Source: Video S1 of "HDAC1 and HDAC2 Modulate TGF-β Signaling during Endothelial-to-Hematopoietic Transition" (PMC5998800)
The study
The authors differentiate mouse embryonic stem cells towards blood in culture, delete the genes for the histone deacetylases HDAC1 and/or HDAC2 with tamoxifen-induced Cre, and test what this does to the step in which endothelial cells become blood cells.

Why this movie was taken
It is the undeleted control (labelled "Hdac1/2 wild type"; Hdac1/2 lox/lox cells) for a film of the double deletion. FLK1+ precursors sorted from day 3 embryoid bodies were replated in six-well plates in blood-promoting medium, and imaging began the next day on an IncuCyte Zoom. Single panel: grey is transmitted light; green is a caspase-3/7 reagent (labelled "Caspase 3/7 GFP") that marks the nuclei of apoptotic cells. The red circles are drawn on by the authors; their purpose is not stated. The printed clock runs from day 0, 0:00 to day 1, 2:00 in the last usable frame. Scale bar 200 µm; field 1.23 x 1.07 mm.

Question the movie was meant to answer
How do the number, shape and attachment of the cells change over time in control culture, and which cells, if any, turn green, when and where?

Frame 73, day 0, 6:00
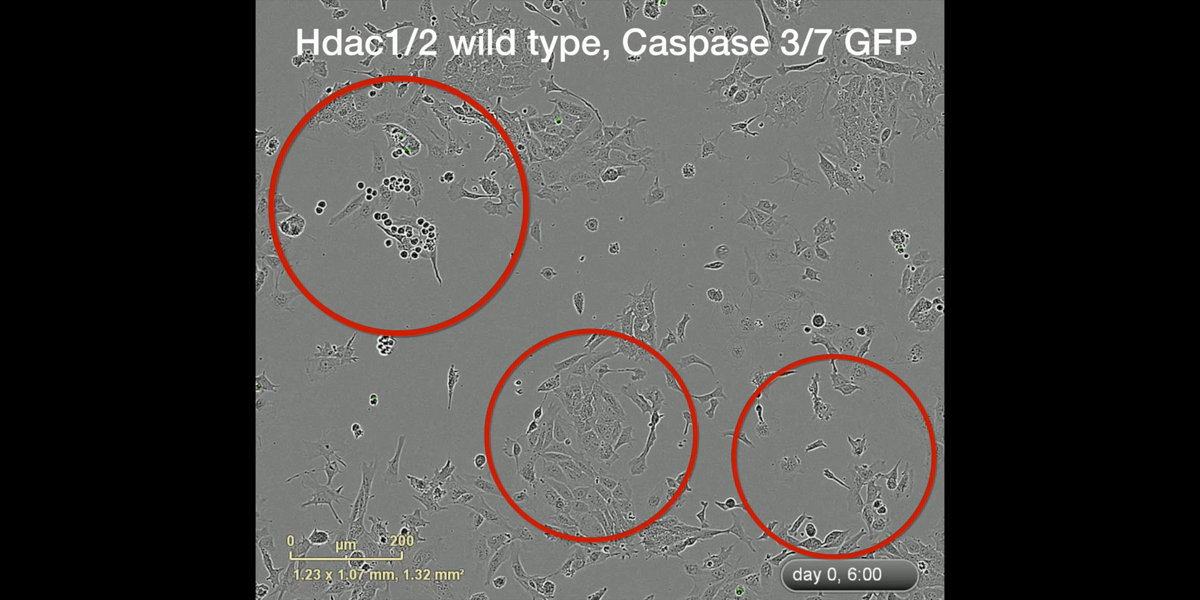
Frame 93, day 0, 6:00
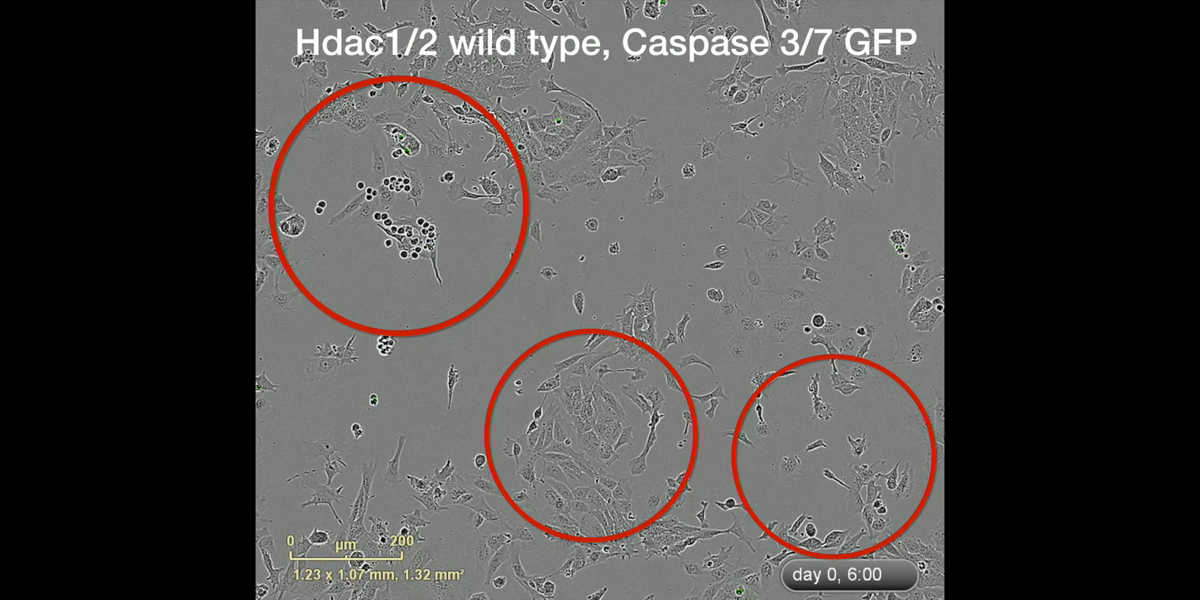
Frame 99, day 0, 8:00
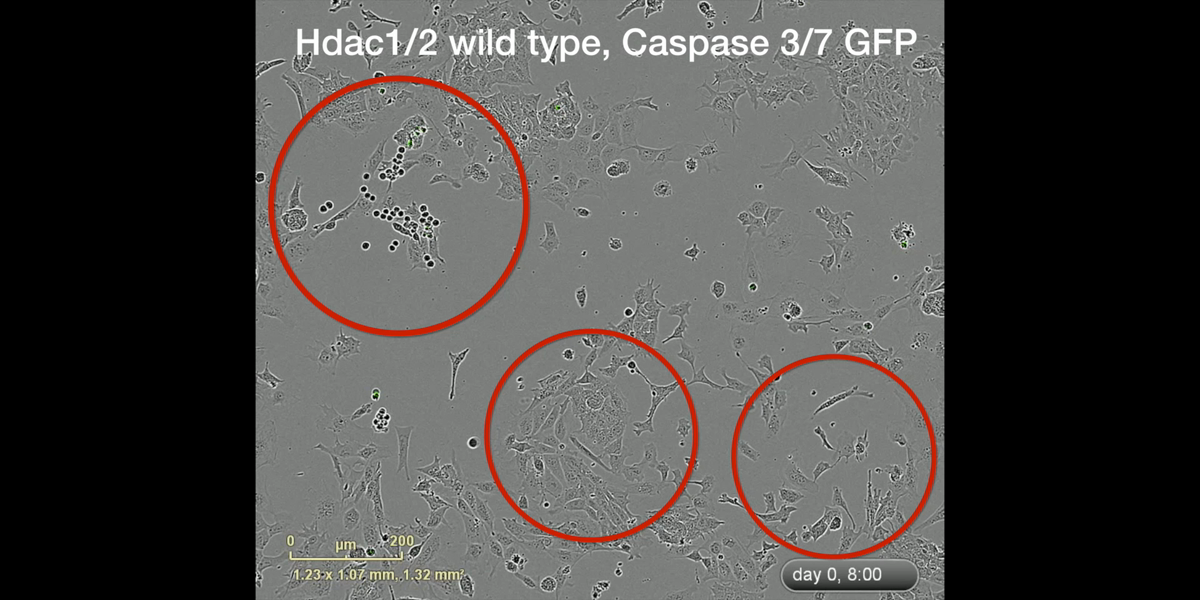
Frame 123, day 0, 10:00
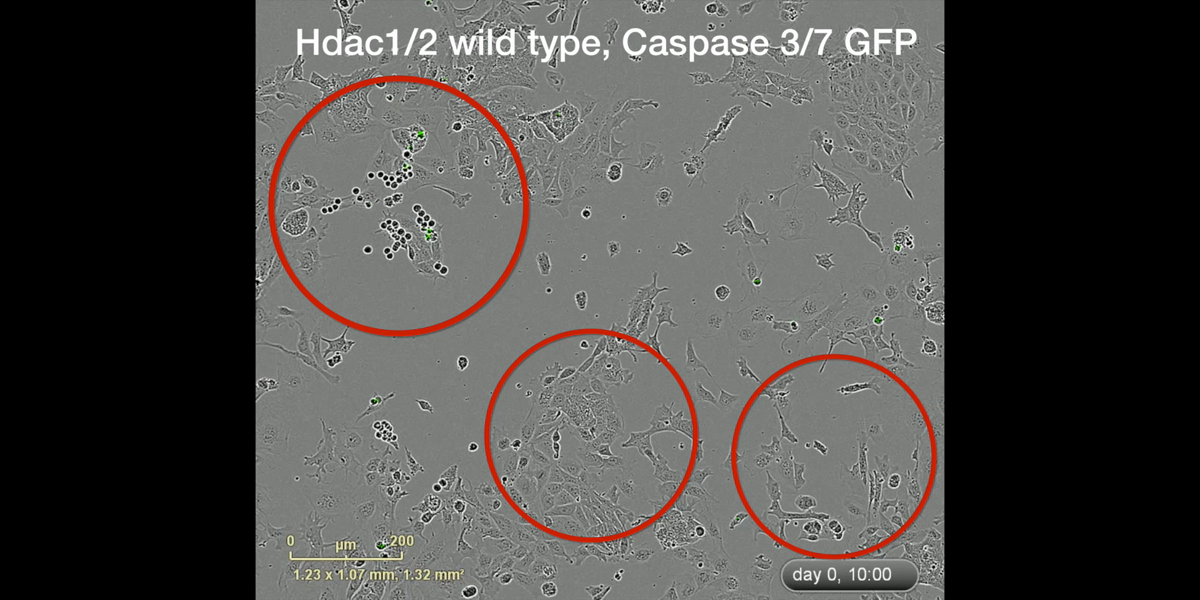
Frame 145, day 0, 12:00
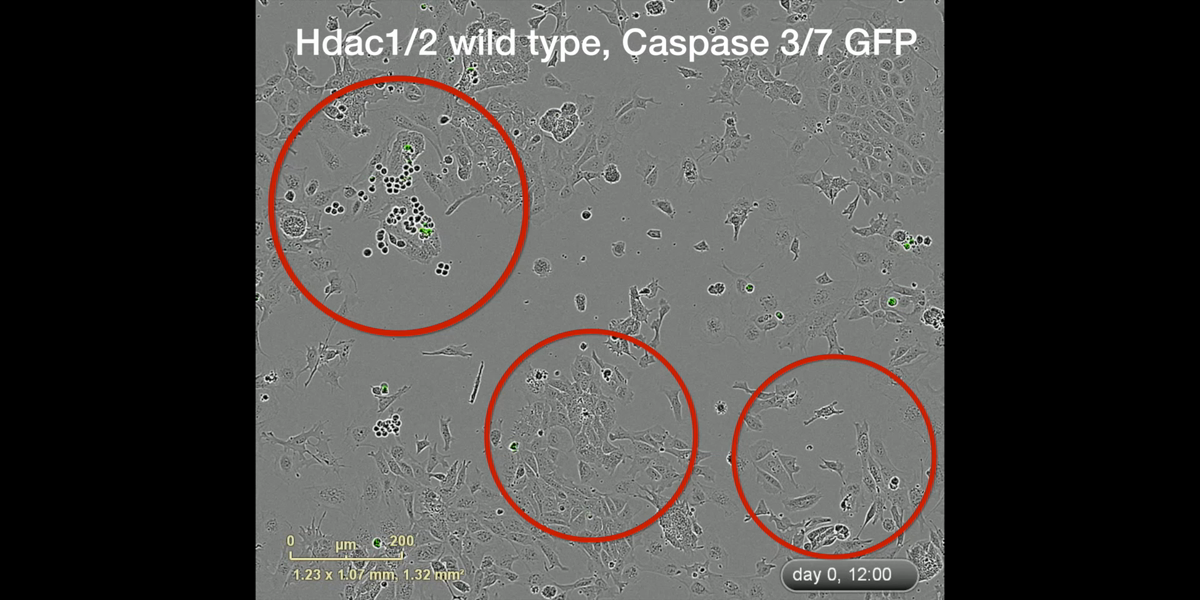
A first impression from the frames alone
An initially free caspase-positive clump appears to be picked up and carried by a motile spindle cell. Seen: the small isolated clump lies on bare substrate and is positive at 6:00-8:00. At 10:00-12:00 a spread or spindle cell touches it. At 14:00 the positive spot sits on an elongated cell. At 16:00 and 17:13 it sits near the middle of a long, still spread spindle cell, very roughly 130 µm from its start, and a spot remains in that area to 20:00. Inference: the adherent cell may have captured or engulfed the dying body (efferocytosis by a non-professional phagocyte) and moved with it. Alternatively, the spindle cell has its own active caspase yet stays spread and motile. Either reading would change what a positive spot on the flat layer means. Known from other work: endothelial and mesenchymal cells can engulf apoptotic neighbours.

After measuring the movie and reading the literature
A dying body shifts after crawling cells touch it
In a control blood-forming culture, one dying cell that had sat almost still on bare plastic for eight hours moved over 100 micrometres while crawling spindle cells were touching it; whether they carried it was not tested, and nothing shows that it was swallowed.

First, what could not be tested: two-hour images cannot show a transfer, there is no membrane label or depth, and contact was not manipulated. Cause, carrier identity and inside-versus-outside are therefore inferred, from one body.

The body itself is real. The movie contains fifteen distinct images with negligible drift. A haloed round cell on bare plastic becomes two-lobed at 2 h and caspase-positive at 4 h. In four of four steps up to 8 h it moves at most 13 µm.

At 8 h a spindle cell is just below it. In four of four images from 10 to 16 h a spindle or spread cell is at the body; at 16 h two parallel spindles are present. The steps between those images are 28, 46 and 69 µm, giving about 132 µm net since 8 h. It then stays near one place while neighbouring cells change.

That this is one body up to 16 h is well supported: it is the only green spot in the central bare area, summed green is flat from 8 to 16 h, and the two-lobed form recurs. This argues against a spindle cell with its own active caspase. After 22 h the green fluctuates and falls, and identity is less sure.

Was it carried? Round objects on bare plastic move a median of 10 µm per interval against 22 µm elsewhere, so movement after contact favours carriage. Several measurements speak against it. The first contact interval shows no jump; steps after 16 h are small despite contact; 5 of 45 bare steps exceed 50 µm, some probably mislinked; and green-spot steps did not rise clearly with local cell cover. Bodies over the flat layer also move 40-67 µm. I put carriage at 60%.

Was it engulfed? Nothing shows it: lobes and green persist to 16 h and the body lies at a cell's edge at 12 and 18 h. My rim measurement could not separate free from associated bodies, so engulfment is not excluded.

The full sequence repeated in 0 of 1 other labelled movie, where five cases were viewed. Association without the bare start was seen once there and once more here.

The paper treats green cells as a population. The nearest known result is astrocytes gathering free corpses with their processes; smooth muscle cells can bind without ingesting. What remains new is one uncontrolled instance in this culture. Its modest lesson is that a green spot lying on a flat cell need not belong to that cell.

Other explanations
1. Coincidence, or rolling in moving medium with chance contact: about 22%. For: bodies over the flat layer also move 40-67 µm in 2 h, and 5 of 45 bare steps exceed 50 µm. Against: four almost motionless steps, then a spindle at the body in four consecutive images.
2. Engulfment (efferocytosis), perhaps brief or late: about 12%. For: adherent cells of many kinds engulf dead cells; green falls after 24 h, though dye loss or tracking loss would do the same. Against: flat green to 16 h, two lobes kept, at a cell's edge at 12 and 18 h. The rim measurement failed to separate free-looking from associated bodies, so engulfment is not excluded.
3. The spindle cell's own caspase is active: about 3%. Against: the body is green and separate before contact and keeps its shape.
4. The original body was lost and another one seen later: about 3% for 8-16 h, higher after 22 h. Against: flat signal, same shape, no other green spot in the central bare area.
5. Drift or repeated-frame artefact: excluded.

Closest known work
Nearest: PMC3312890 (opened, passages): in time-lapse of injured neural cultures, astrocyte processes adhere to free-floating dead cells and gather them to the cell body. Same: capture and displacement of a dead cell by an adherent cell. Differs: astrocytes do not migrate, and uptake is proven by confocal and electron microscopy. Left as new: only the culture type and a move of over 100 µm among motile spindle cells, in one body.
PMC7461560 (opened, passages): fibroblasts move to and engulf melanosome clusters, and internalise apoptotic melanocytes; uptake shown, not carriage.
PMC3485219 (opened, passages): smooth muscle cells bind and ingest aged red cells; PS-enriched native red cells bound but were not engulfed, a precedent for binding without uptake.
PMC5712531 (opened, passages): review; fibroblasts, endothelial and mesenchymal cells engulf, and can take hours to respond after recognition.
PMC11390485 (opened, passages): hair follicle stem cells engulf dying neighbours.
PMC8085119 and PMC3728300 (abstracts only, not opened): blastomere clearance; tethering by CD14 on non-myeloid cells.

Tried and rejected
Rim brightness for inside versus outside: failed its own control, not used. Halo sectors in a fixed radius: 10-12 of 12 at all times, but contaminated by cell edges, not used. Displacement of green spots by local cell cover: only two steps fell in the barest class, and the next classes showed no clear rise with cover (medians 17, 25, 20 µm), so this test gives no support for contact driving movement. First spot-tracking pass included static overlay pixels and was redone with masking.

